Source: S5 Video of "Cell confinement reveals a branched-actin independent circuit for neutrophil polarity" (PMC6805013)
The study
The authors use CRISPR knockouts in human neutrophil-like cells (differentiated HL-60, dHL-60) to ask what branched actin assembly, and the WAVE complex that promotes it, do in cell polarity, and combine this with mechanical perturbations of the cells.

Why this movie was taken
It compares wild-type (left panel) and WAVE-null cells (right panel; HEM1 knockout, which removes the WAVE complex) in hypotonic medium (0.5× isotonic), a treatment that swells cells. Cells sit unconfined on fibronectin-coated glass and are stimulated with uniform chemoattractant (100 nM fMLP). The grey signal is PakPBD-mCitrine, a biosensor that is enriched where Rac is active; some of it is also diffuse in the cytosol. Each frame is a single confocal plane in the lower half of the cell, just above the ventral surface, every 10 s; the printed clock runs from 0 to 200 s. Stimulation is probably just after 0 s, but this is not stated for this movie. Scale bar 10 µm.

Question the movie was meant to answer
In hypotonic medium, how is Rac activity distributed in wild-type and WAVE-null cells over time after chemoattractant, and what shape do the cells and their protrusions take?

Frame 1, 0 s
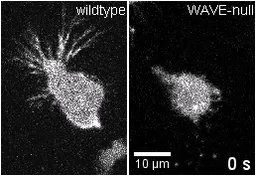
Neutrophil-like cells turn chemoattractant into movement. In neutrophils generally, fMLP receptors signal through Gi to activate Rac at one pole; Rac-GTP engages the WAVE complex, WAVE switches on Arp2/3, and the resulting branched actin pushes out a broad lamellipodium, while RhoA and myosin contract the rear. Actin also feeds back on Rac, and membrane tension is thought to help hold the cell to one front. Knocking out HEM1 removes the link from Rac to Arp2/3 through WAVE. Hypotonic medium draws water in, which should unfold membrane reserves. It need not raise tension: halving the osmolarity left tether force and polarity unchanged in dHL-60 cells, and only quarter-strength medium raised tension (PMC4900667). The movie therefore asks where Rac becomes active and what protrusions form in swollen cells.

At 0 s the wild-type cell already looks polarised: PakPBD is concentrated along one end, most strongly at a small corner, suggesting local Rac activity there. The opposite end narrows into a fan of long, thin processes, probably retraction fibres still stuck to fibronectin, though filopodia are possible. The WAVE-null cell is rounder, with one tapered process and a small ring-like, perhaps bleb-like, protrusion on the other side. Its PakPBD is mostly diffuse, probably largely cytosolic, with only slight unevenness and no clear Rac-rich front.

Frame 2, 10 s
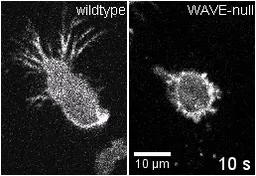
Both cells begin to activate Rac within these 10 s, so Rac can be switched on without WAVE; what differs so far is where, and how much. In the WAVE-null cell, PakPBD leaves the interior, which dims by about 40%, and gathers around nearly the whole rim, heaviest on the side away from the tapered process. This fits receptors all over the surface signalling to Rac at once, and supports stimulation close to 0 s. Folded membrane or a small focus shift could exaggerate the rim. The edge there is now knobbly with short protrusions and no lamellipodium, as expected if active Rac cannot reach Arp2/3 through WAVE.

The wild-type cell builds on its existing polarity: the Rac-rich corner grows into a blunt lobe, advancing roughly 2–3 µm, probably by WAVE-driven branched actin, with a thinner PakPBD band along the adjoining front edge. Its interior dims by only about a fifth, so recruitment to the membrane has started but is less complete. Its bulging flank draws in about 3 µm, perhaps through contraction, while the rear fibres largely stay in place, favouring attached retraction fibres.

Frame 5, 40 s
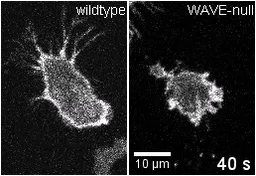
The wild-type cell now activates Rac around its whole edge, so its initial bias toward one pole has weakened. By 20 s PakPBD lines the flanks and rear as well as the front, and the rim persists to 40 s. The interior falls to about half its starting brightness by 30–40 s, and a second wild-type cell at the field edge dims by 20 s too, so recruitment from the cytosol is likely, though a small focus shift could sharpen the rim. Both genotypes thus respond globally, the wild type a little later. Its front stays smooth and broad but gains only about 1 µm; a dimmer fringe beyond the bright edge at the old corner could be a thin sheet or a small bleb. The rear edge is drawn into concave arcs between fibre bases, as expected of a tense edge held by adhesions.

The WAVE-null cell keeps its Rac activity at the rim, its interior also down to about half, but concentrates it in persistent knobs, mostly opposite the tapered process, which becomes a knob on a thin neck. Its body footprint grows by roughly 10–15% by 40 s, perhaps through swelling or spreading. Rac without WAVE still accompanies protrusion, probably using other actin assembly or pressure, but no continuous lamellipodium forms.

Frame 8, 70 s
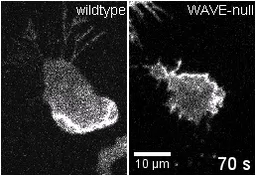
The wild-type cell resolves its global Rac activation into a single front. PakPBD leaves the far flank first, by 50 s, then most of the rear by 60 s, and by 70 s a broad, brighter crescent remains at the original pole. The early bias was therefore masked, not erased. The crescent advances about 1–2 µm and widens sideways. The fringe I called sheet or bleb joins this continuous margin, favouring a lamellipodium. Winner-take-all polarity of this kind probably combines local positive feedback with longer-range inhibition, perhaps through tension or competition for limiting components. The rear now shows only cytosol-like signal and has begun to withdraw, by about 2–3 µm, mostly after 50 s. Its fibres lose about half their signal while the cytosol behind the front stays steady, consistent with Rac switching off there, though thinning of the fibres would look the same.

The WAVE-null cell narrows its Rac activity only partly. Its lower margin dims, but PakPBD stays on the knobs and strengthens along a straight upper edge, so no single front has won yet. The knobs barely advance, while a thin finger near the neck lengthens and the necked knob becomes spiky, suggesting filopodia-like, WAVE-independent actin.

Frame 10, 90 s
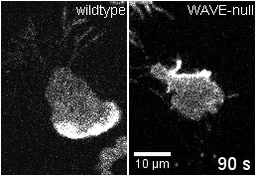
Both cells now consolidate Rac activity on one side, so WAVE is not required to polarise Rac in this cell, at least briefly. The PakPBD of the WAVE-null cell fades from the knobs opposite the neck as that side smooths, while the upper edge strengthens from 80 s. The thin process left on the opposite side may be a retraction fibre. The upper edge itself hardly advances: growth is confined to a blunt corner knob and the thickening, curved finger by the neck, probably because Rac's actin output without WAVE is local and poorly coordinated.

The wild-type cell turns polarity into translocation. Its crescent advances about 1.5 µm and deepens inward, consistent with a broad lamellipodium lined with active Rac. The rear keeps withdrawing at a fairly even pace, another 2.5–3 µm in 20 s, and narrows, leaving fibres behind, probably through myosin contraction and adhesion release, though pull from the front could contribute. The centre of the cell moves about 2 µm toward the front.

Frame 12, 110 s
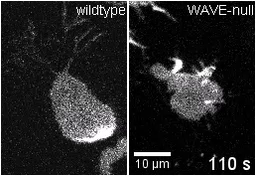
Both cells confine Rac activity to smaller zones. In the wild-type cell, PakPBD thins at both ends of the crescent by 100 s, leaving by 110 s a bright patch at one front corner and a thin band beside it. The interior brightens by about a fifth, consistent with sensor returning to the cytosol, so total Rac activity has probably fallen, perhaps through receptor adaptation or continued competition for front components. The front advances only about 1 µm while its shoulders draw in and the rear tapers onto its fibres. Lost Rac-WAVE drive at the shoulders, contraction or both could explain this teardrop shape.

The WAVE-null cell cannot keep its Rac-rich edge continuous: PakPBD thins in the middle by 100 s and is nearly gone there by 110 s, but stays in the hooked finger and the corner knob, which sprouts several spikes. My 90 s consolidation was therefore transient as a continuous edge, though the side bias largely persists. A bright streak inside the opposite flank at 110 s, where the thin process shortens, could be new Rac activity or folded membrane.

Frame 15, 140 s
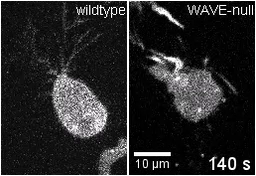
The wild-type cell loses its front. The PakPBD patch at the front corner dims and blurs inward by 120 s and is gone by 130 s, so the narrowing at 110 s now looks like the start of collapse. As the interior brightens, consistent with sensor release, that corner draws back about 2–2.5 µm and the cell becomes a smooth egg still tethered to its rear fibres. Without Rac-WAVE drive, contraction and tension probably win; adaptation or a rise in tension could have triggered the loss, although lifting out of the focal plane may contribute. Faint patches near the front flanks at 140 s are not yet a new front.

The WAVE-null cell keeps Rac activity mainly in its hooked finger. The corner knob flattens, leaving a stump and a separate-looking thin filament, while the flank streak vanishes by 120 s, so it was transient. By 130 s the finger meets a process from a neighbour; by 140 s that link fades and bright strands lie along the necked knob. Here Rac-rich protrusion persists but remains finger-like, without a broad front.

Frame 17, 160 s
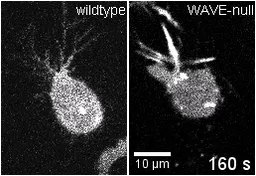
The WAVE-null cell now puts its Rac-rich membrane into long, straight spikes. By 150 s a PakPBD-bright spike about 11 µm long stands at the base of the hooked finger, and by 160 s it is thicker and roughly 1 µm longer. A second spike, brightest toward its tip, appears across the upper edge. The first appearance implies about 1 µm/s, very fast for actin-driven growth, so these are probably at least partly existing fingers swinging down into the focal plane. A PakPBD patch persists inside the finger base, and a new one at 160 s lies inside the opposite flank, perhaps a Rac-rich fold. The body rounds as the corner stump disappears.

The wild-type cell stays without a front: the faint 140 s patches did not develop. By 160 s its interior is as bright as at 0 s, while a neighbouring cell in the same field stays constant, so most sensor has probably returned to the cytosol and the Rac response has largely ended. The cell now moves backward: its former front draws back 1–1.5 µm and its centre shifts about 1.5 µm toward the rear fibres, while its footprint hardly changes and its rear thickens onto those fibres. Fibres pulling elastically on a cell with no front, or renewed spreading at the rear, could explain this. A slightly brighter front flank and one interior spot at 160 s could be new Rac activity, but the spot could equally be a membrane fold or vesicle.

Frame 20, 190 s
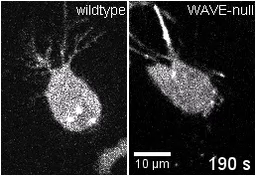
The WAVE-null cell still channels Rac activity into spikes, with no broad front. The tip of its main spike advances 5–6 µm in 30 s, about 0.2 µm/s, a plausible rate for actin growth. The PakPBD-rich segment shifts outward with it, leaving a dimmer cone of cytosol-like signal at its base, so tilting of the spike out of the plane could contribute. The second spike, or more than one, appears at very different angles, pointing away from the body at 170 s and lying beside the opposite shoulder by 190 s. This favours my idea of fingers swinging through the focal plane. The body smooths into an oblong as the necked knob broadens into it, while the patches at the finger base and opposite flank shrink to small remnants, so neither seeds a front.

The wild-type cell now carries three PakPBD patches near its former front: the interior spot persists, the flank spot strengthens and another appears by 190 s. This may be local Rac reactivation, though folded membrane remains possible, and the edge does not advance; it slips back nearly another 1 µm, and the centre of the cell moves with it toward the rear. There the fibres brighten again in their old places and signal thickens strongly around one group of them, with little change in the cytosol. This suggests renewed protrusion or membrane gathering along fibres that had stayed attached.

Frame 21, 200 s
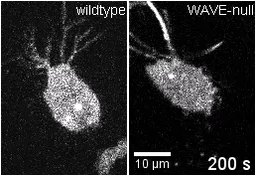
The WAVE-null cell ends with its strongest PakPBD signal still in spikes, while its body makes no broad front. Its main spike bends into a smooth arc and its tip leaves the field, so growth can no longer be judged. The second spike, brightest toward its tip, now shows about 8 µm of shaft, and its tip lies about 9 µm from the short piece seen at 190 s. If this is the same spike, that is too fast for actin growth and supports swinging through the focal plane. These spikes therefore seem flexible and largely unattached to the substrate. The finger-base remnant rounds into a compact spot, perhaps a fold or vesicle, while the opposite-flank spots fade and only small, dim knobs fringe that end.

The wild-type cell does not rebuild its front: one edge patch disappears, the other dims, and the edge stays put, so any Rac reactivation there was brief. The persistent interior spot now looks more like a fold or vesicle. The rear instead re-extends: it broadens between the fibre bases and gains about 1 µm, so the footprint grows slightly. It carries no Rac-rich rim like the earlier front, so this is probably spreading or pulling along attached fibres, not a new lamellipodium.

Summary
Chemoattractant receptors activate Rac in neutrophils. WAVE normally converts active Rac, through Arp2/3, into a branched-actin lamellipodium, while myosin pulls in the rear. Here the wild-type cell starts with a weak Rac bias at one pole, activates Rac around its whole rim by 20–40 s, then by 70 s confines it to a broad crescent at that pole. From 40 to 110 s its centre moves about 5 µm forward as the front advances and the rear withdraws. Rac activity then shrinks to one corner and is lost by 130 s. By 160 s the cytosolic signal is back at its 0 s level, so the Rac response has largely ended. The cell then reverses: from 120 to 200 s its centre slips back about 4 µm and its rear re-extends onto probable retraction fibres, with only brief, uncertain Rac reactivation.

The WAVE-null cell recruits PakPBD to its rim by 10 s and forms knobs. By 90 s it favours one side, so Rac can be polarised, at least briefly, without WAVE. This edge hardly advances and breaks up by 110 s into a finger and a spiky knob. From 150 s its strongest signal lies in long spikes, some probably swinging through the focal plane.

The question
The movie answers this partly. In hypotonic medium, wild-type Rac activity goes from the whole rim (40 s) to one crescent behind a smooth, broad, lamellipodium-like front (70–110 s), then disappears from that front (130–200 s). WAVE-null Rac activity goes from a knobbly rim (10–40 s) to one side (90 s), then to fingers and spikes (110–200 s), never with a broad advancing front. Shape and distribution are clear in these frames. The limits are one followed cell per genotype, one plane near the substrate and no membrane marker to exclude folds. Swelling was not measured, and halving osmolarity left tension and polarity unchanged in earlier dHL-60 work (PMC4900667). The study's companion movies, where no hypotonic treatment is stated, also show WAVE-null cells with Rac-rich spikes, some before stimulation, so spikes are not specific to swelling.

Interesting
1. The wild-type cell loses its front by 130 s and reverses, while the WAVE-null cell keeps Rac-rich protrusions to 200 s, its cytosolic signal recovering later and less fully. The followed wild-type cell in a companion movie keeps a Rac-rich front to 200 s. Adaptation is a good candidate: HL-60 cells have a local, Rac-dependent Rac inhibition that works even with actin depolymerised (PMC10553818). Branched actin or swelling might add to it. The difference is clear in these cells; its cause and generality are uncertain. Many cells could be imaged in volume with a membrane marker, in isotonic and hypotonic medium, adding an Arp2/3 inhibitor.

2. The wild-type front re-forms at its original pole after Rac activity spreads around the rim. The cell may keep a memory, perhaps in rear myosin or adhesions. I am moderately sure of the sequence and unsure of the mechanism. Myosin inhibition, or optogenetic Rac activation at the rear before stimulation, would test it.

3. WAVE-null spikes carry strong PakPBD, bend and change angle, suggesting flexible, unattached protrusions. The PakPBD domain can also bind Cdc42 (PMC10553818), and Dictyostelium cells lacking SCAR/WAVE and WASP make filopods through the formin dDia2 (PMC5800805), so a Cdc42–formin route is possible. I am fairly confident of flexibility, less of growth or actin content. Fast volumetric imaging with actin and membrane markers, plus formin or Arp2/3 inhibition, could separate swinging from growth and identify the assembly machinery.

